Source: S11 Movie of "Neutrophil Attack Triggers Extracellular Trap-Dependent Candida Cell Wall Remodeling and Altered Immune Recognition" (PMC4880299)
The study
The authors incubate filaments (hyphae) of the fungus Candida albicans with mouse bone-marrow neutrophils, in culture and in infected mice, and ask whether and how the fungal cell wall changes when immune cells meet it.

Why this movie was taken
It is part of a set following fungal proteins linked to cell wall organisation over time. The strain expresses Sur7-GFP (green); Sur7 marks eisosomes and is deposited in new cell wall. Hyphae were labelled with streptavidin-Alexa 647 on the biotinylated surface and incubated with neutrophils and Calcofluor white (chitin stain). Only the green Sur7-GFP channel is shown, in one panel; neutrophils, Calcofluor and streptavidin are not displayed (a companion movie, S10, has blue, green and DIC). Live fluorescence imaging in a dish, binned 2x2, one frame every 5 min, 25 frames (about 2 h). One of 7 timelapses. No clock or scale bar is seen in the two frames checked; time since neutrophil addition or contact is not stated.

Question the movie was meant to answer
Does the distribution or brightness of Sur7-GFP along the hypha change over time in the presence of neutrophils, and if so where and when?

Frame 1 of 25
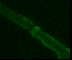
The hypha is a chain of tubular cells, each bounded by a plasma membrane under a wall of chitin, β-glucan and outer mannoproteins. Sur7 is a four-pass protein of that membrane, concentrated in eisosomes, which are furrow-like, largely immobile domains. Work on C. albicans mutants shows that losing Sur7 causes misplaced, ingrown wall (PMC5753163), so Sur7 helps confine wall synthesis to the right sites. Neutrophils attack hyphae with oxidants, proteases and extracellular traps. The experiment asks whether the fungus answers such stress by redistributing Sur7 along its side walls, which would point to local wall remodelling.

At the start, Sur7-GFP is dim but already uneven. It follows the cell edges as a patchy, broken outline with a weaker interior, as expected for clustered eisosomes in the membrane, though single patches are barely resolved. The two segments meet at a narrow gap with little Sur7, probably a septal junction. The lower cell's end beside the gap carries roughly a third more Sur7 than its own side walls, with a patch on one shoulder, and the upper cell is dimmer. Behind this end the lower cell narrows to a slight neck, then widens. No neutrophil shows in this channel, but in the companion view of the same field one lies against the lower cell close behind this end and another flanks the opposite side. Local enrichment may therefore have begun before recording, or may be the cell's ordinary pattern.

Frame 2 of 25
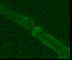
The hypha has not visibly redistributed Sur7 in these first 5 minutes. The lower cell still carries slightly more Sur7 than its neighbour, and the patch on its shoulder beside the junction persists without clearly growing, so it looks like an existing domain rather than a rapid response. Along one side wall of that cell, Sur7 now resolves into a row of separate spots, consistent with eisosome clusters in the membrane. The spots were already hinted at, so a small focus change explains their sharpness better than new assembly does; the upper cell has meanwhile become more blurred.

The medium around the hypha is also brighter, so the higher signal inside the cells and in the gap between them cannot be read as added Sur7. The rise is the same on all sides of the hypha, while the hypha's signal above it is unchanged, so it is a general background increase rather than glow from nearby neutrophils. Real deposition should instead appear as a local rise above this haze that lasts over several frames.

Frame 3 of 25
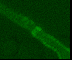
The lower cell now carries a little more Sur7 signal at its end beside the junction, the first hint of a local rise, though not yet a secure one. The shoulder patch has become brighter, and a second patch stands out on the opposite shoulder. Together they outline the cell end as a patchy cap, so the earlier "shoulder patch" is better read as part of this cap. Curved membrane seen edge-on could produce the same pattern without added protein.

Sur7 spots also stand out more along the side wall opposite the earlier row, and a faint patch appears on the upper cell near the gap. Eisosomes are known to be largely immobile, so clusters coming into focus is more likely than Sur7 moving across the cell. The surroundings have brightened again too, so part of the overall gain is haze. If the hypha is adding Sur7 to its membrane, the cap and side walls should keep rising above that background.

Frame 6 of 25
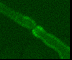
The hypha now shows Sur7 concentrated on both flanks of the lower cell beside the junction, and this pattern has built up over 15 minutes rather than flickering. The flank facing the upper cell's patch stood out first, then the opposite one, and both now hold distinct bright clusters. Sur7 signal in this cell end has risen by nearly a third above its surroundings, while the side walls farther back and the medium have hardly changed. That meets the earlier test for a local rise, so added Sur7 is plausible, perhaps delivered by exocytosis as wall is reinforced near the septum.

The upper cell's end gains Sur7 by about a third as well, from a lower start, so both sides of the junction are involved. Focus still contributes. The side walls have changed from separate spots to smoother lines around a dimmer interior, and the upper cell's edge and shoulder patch have sharpened, as when the focal plane nears mid-cell. The end face between the lower flanks stays weaker, so the "cap" is better read as a collar around the shoulder. Whether neutrophils prompted it cannot be judged from this channel.

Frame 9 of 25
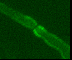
Both cells keep adding Sur7 beside the junction over these 15 minutes, with the stronger pool still in the lower cell's collar. On one flank the separate clusters come to look like a nearly continuous arc, although blur at this resolution could join them. The arc reaches slightly farther from the junction, then stops abruptly where the dimmer side wall begins. On the other flank, two clusters hold their places relative to the cell end, as expected of largely immobile eisosomes, while fainter Sur7 begins to appear beyond them. Local addition at the collar's outer edge, probably by exocytosis, fits better than clusters migrating in.

The side walls fade and sharpen again between frames, but their average Sur7 stays level while the collar rises, so focus alone explains the collar less well. The collar ends at the slight neck in the cell outline. That neck has been there from the start, so the cell end has not visibly swollen. The upper cell's end gains about a fifth more Sur7, strongest along one flank, so the enrichment is two-sided though unequal.

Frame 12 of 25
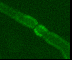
The lower cell now carries Sur7 enrichment along a comparable length of both flanks, so the domain looks more like a band around the cell end than a one-sided patch. The flank with two clusters now shows a third, farther from the junction. It was faint before, becomes distinct within 5 minutes, blurs once, and is there again at the end. The collar itself does not clearly get brighter, so its main build-up is slowing while the membrane at its margin fills in, probably by local insertion, although a slight roll of the hypha could expose more of an existing band.

The opposite arc resolves into separate clusters again, as expected if discrete eisosome groups had been blurred together. Behind the collar the cell narrows at its neck before widening again. The end is no wider than before, so there is no sign that the wall there has yielded to turgor.

The upper cell is now gaining faster. Relative to the side walls, its end rises by about 15% against about 5% for the lower collar, with a continuous arc along one flank and a weaker opposite edge. The two cell ends therefore enrich Sur7 on different schedules, the lower one first.

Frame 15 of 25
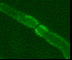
The lower cell is maintaining its Sur7 band and sharpening its outer margin. Over 15 minutes the row of clusters on each flank keeps its place, as expected of largely immobile eisosomes, and the third cluster brightens further, though it remains the weaker one. The band ends abruptly at about the same distance from the junction on both flanks. The cell surface between the flanks is also brighter than behind the band, so the enrichment probably encircles the cell end. Sur7 is likely being inserted and retained within this membrane territory, although crisper focus in the latest frame may exaggerate the edge. A faint dark line crosses the margin at the neck. Sur7 there is no lower than before, so it is probably neck membrane left out of the enrichment; the companion chitin stain shows no separate band there, as a mature septum should.

The upper cell's arc along one flank is now clear, strongest at its far end, and its opposite edge is rising too. Septum-linked wall remodelling could explain a response on both sides. So could neutrophil attack on the lower cell, if damage or signals reach its neighbour.

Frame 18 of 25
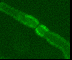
The hypha is now holding its Sur7 enrichment in the lower cell while the upper cell still gains a little. In the lower cell, the clusters on both flanks keep their order and spacing for 15 minutes, the band ends at the same distance from the junction, and its Sur7 stays at about twice that of the side walls. The build-up there has stopped, and this cell end is not visibly elongating. Known eisosome immobility would help keep Sur7 there, with any further delivery probably roughly balanced by turnover.

The upper cell's arc persists in every frame, running from the junction to an abrupt far end, and its signal rises slightly further. The surface beside it and the opposite edge are also brighter than the cell farther back, making this a longer, weaker and later counterpart to the lower band. Sustained enrichment on both sides favours a shared stimulus or septum-linked remodelling, but does not identify neutrophils as the cause.

The dark line across the lower band's margin fades, as expected of a shallow, focus-dependent contrast at the neck.

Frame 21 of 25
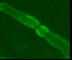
The hypha is still retaining Sur7 on both sides of the junction, and the upper cell's gain has now levelled off too. In the lower cell, the clusters on both flanks keep their order, and the band ends at nearly the same distance from the junction for another 15 minutes, supporting a stable membrane territory. The clusters soften and lose peak brightness in the latest frame, but the side walls behind them blur too, so a focus change explains this better than eisosome disassembly or Sur7 removal.

The upper cell's enrichment is not confined to one flank. Sur7 also marks the opposite edge, at about twice its starting level though weaker than the arc, and both edges and the surface between them are brighter than the cell farther back. Its territory therefore probably encircles the cell end, longer and weaker than the lower band.

The lower cell still narrows behind its band by the same amount as at the start, so the step is a standing neck rather than new swelling. Wall remodelling need not have changed the cell's shape.

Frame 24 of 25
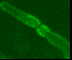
The hypha is maintaining both Sur7 territories without extending them. In the lower cell the clusters on both flanks brighten and sharpen again in the latest frame. This supports blur, rather than eisosome disassembly, as the cause of their earlier softening. The band still ends at about the same distance from the junction. The upper cell keeps its long arc, with a weaker outline on the opposite flank, so enrichment persists on both sides.

At the lower band's margin, a narrow Sur7-poor zone crosses the cell at the neck and notches both flanks, after showing faintly 10 minutes ago and blurring in between. Its recurrence in the same place suggests a real boundary seen only in good focus. Sur7 there is close to its starting level, so this stretch seems to have been passed over rather than cleared. The companion chitin stain is concentrated at the cell ends beside the junction and shows no separate band at this margin, so a finished septum is unlikely. Neck membrane curving out of focus fits better, and could help explain why the band looks so sharply bounded.

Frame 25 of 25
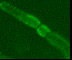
The hypha ends the movie with both Sur7 territories in place and no further change over these 5 minutes. In the lower cell the flank clusters soften, but the band still ends at the neck in the cell outline. The side walls behind it blur as well, so focus loss explains this better than Sur7 removal. The Sur7-poor zone at the margin also blurs into the dim cell behind. The upper cell keeps its long arc and its weaker opposite edge.

Over about 2 hours, Sur7 went from weakly uneven to clearly enriched on both sides of the junction. The lower collar built up mainly between about 10 and 45 minutes, from near side-wall level to about twice it. The upper end rose more slowly, between about 10 and 85 minutes, and both then held. Side-wall Sur7 barely changed, so focus or background does not account for the rise. In the companion view, chitin stain climbs at the same two cell ends, and neutrophils lie beside the lower cell. Local insertion and retention in eisosomes, linked to wall remodelling, is the likeliest cause. Whether neutrophils triggered it needs a neutrophil-free control.

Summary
The hypha's plasma membrane holds Sur7 in eisosomes, furrow-like domains known from other work to be largely immobile and needed for properly placed wall (PMC5753163). At 0 min Sur7-GFP was dim and already slightly concentrated at the lower cell's end beside the probable septal junction. From about 10 to 45 min that end gained Sur7 on both flanks, rising from near side-wall level to about twice it, and formed a collar ending at a pre-existing neck in the cell outline. The upper cell formed a weaker, longer territory over about 10 to 85 min, from about three-quarters of the lower side-wall level to about 1.6 times it. Both then persisted to 120 min, while cluster sharpness varied with focus. The junction itself stayed poor in Sur7, the side walls behind the collar stayed level, and the cell end did not widen. Local insertion and retention in eisosomes, linked to wall remodelling, probably explains this pattern.

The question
Mostly yes for where and when. Frame 1 shows weak unevenness, frame 6 clusters on the lower cell's flanks, frame 12 a collar with a growing upper arc, and frames 21 and 25 stable enrichment on both sides of the junction. The local gain is secure, because the side walls serve as an internal reference: haze rises uniformly and only in the first 10 minutes, and focus would not raise two cell ends while the walls between stay level. The companion movie (S10) shows the same hypha. Calcofluor-stained chitin rises at the same two cell ends, and neutrophils lie on both sides of the lower cell, one just behind the collar until it loses its round outline at about 30 to 35 min. This places neutrophils near the lower collar but does not prove cause: none is seen against the upper cell's end, enrichment began near a junction, and the opened movies include no neutrophil-free hypha. Times assume even 5-minute frames.

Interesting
1. Sur7 stops rising in the lower collar at about 45 min, but chitin stain there keeps climbing to the end. Sur7 may mark out the territory early while wall is thickened within it, though slow dye uptake could also prolong the chitin rise. Confidence is moderate for the timing and low for the cause. Adding dye only at set times would test this.

2. The lower collar ends at a neck, and a Sur7-poor zone recurs there. Sur7 at this neck hardly changes throughout, and chitin shows no separate band, so it is more likely membrane left out of the enrichment than a new septum. What sets this edge is unknown. A septin marker and three-dimensional imaging would help.

3. Both cells respond, although neutrophils are seen only beside the lower one. The lower cell gains first and the upper cell later, which would fit damage at one cell affecting its neighbour, or a septum-linked programme. The upper cell's far end, a rounded blind end that drifts into view, shows no comparable gain, so enrichment is not general along the cell. Confidence is low, because contacts before recording are unknown. A wider field, with and without neutrophils, would show whether every junction responds.

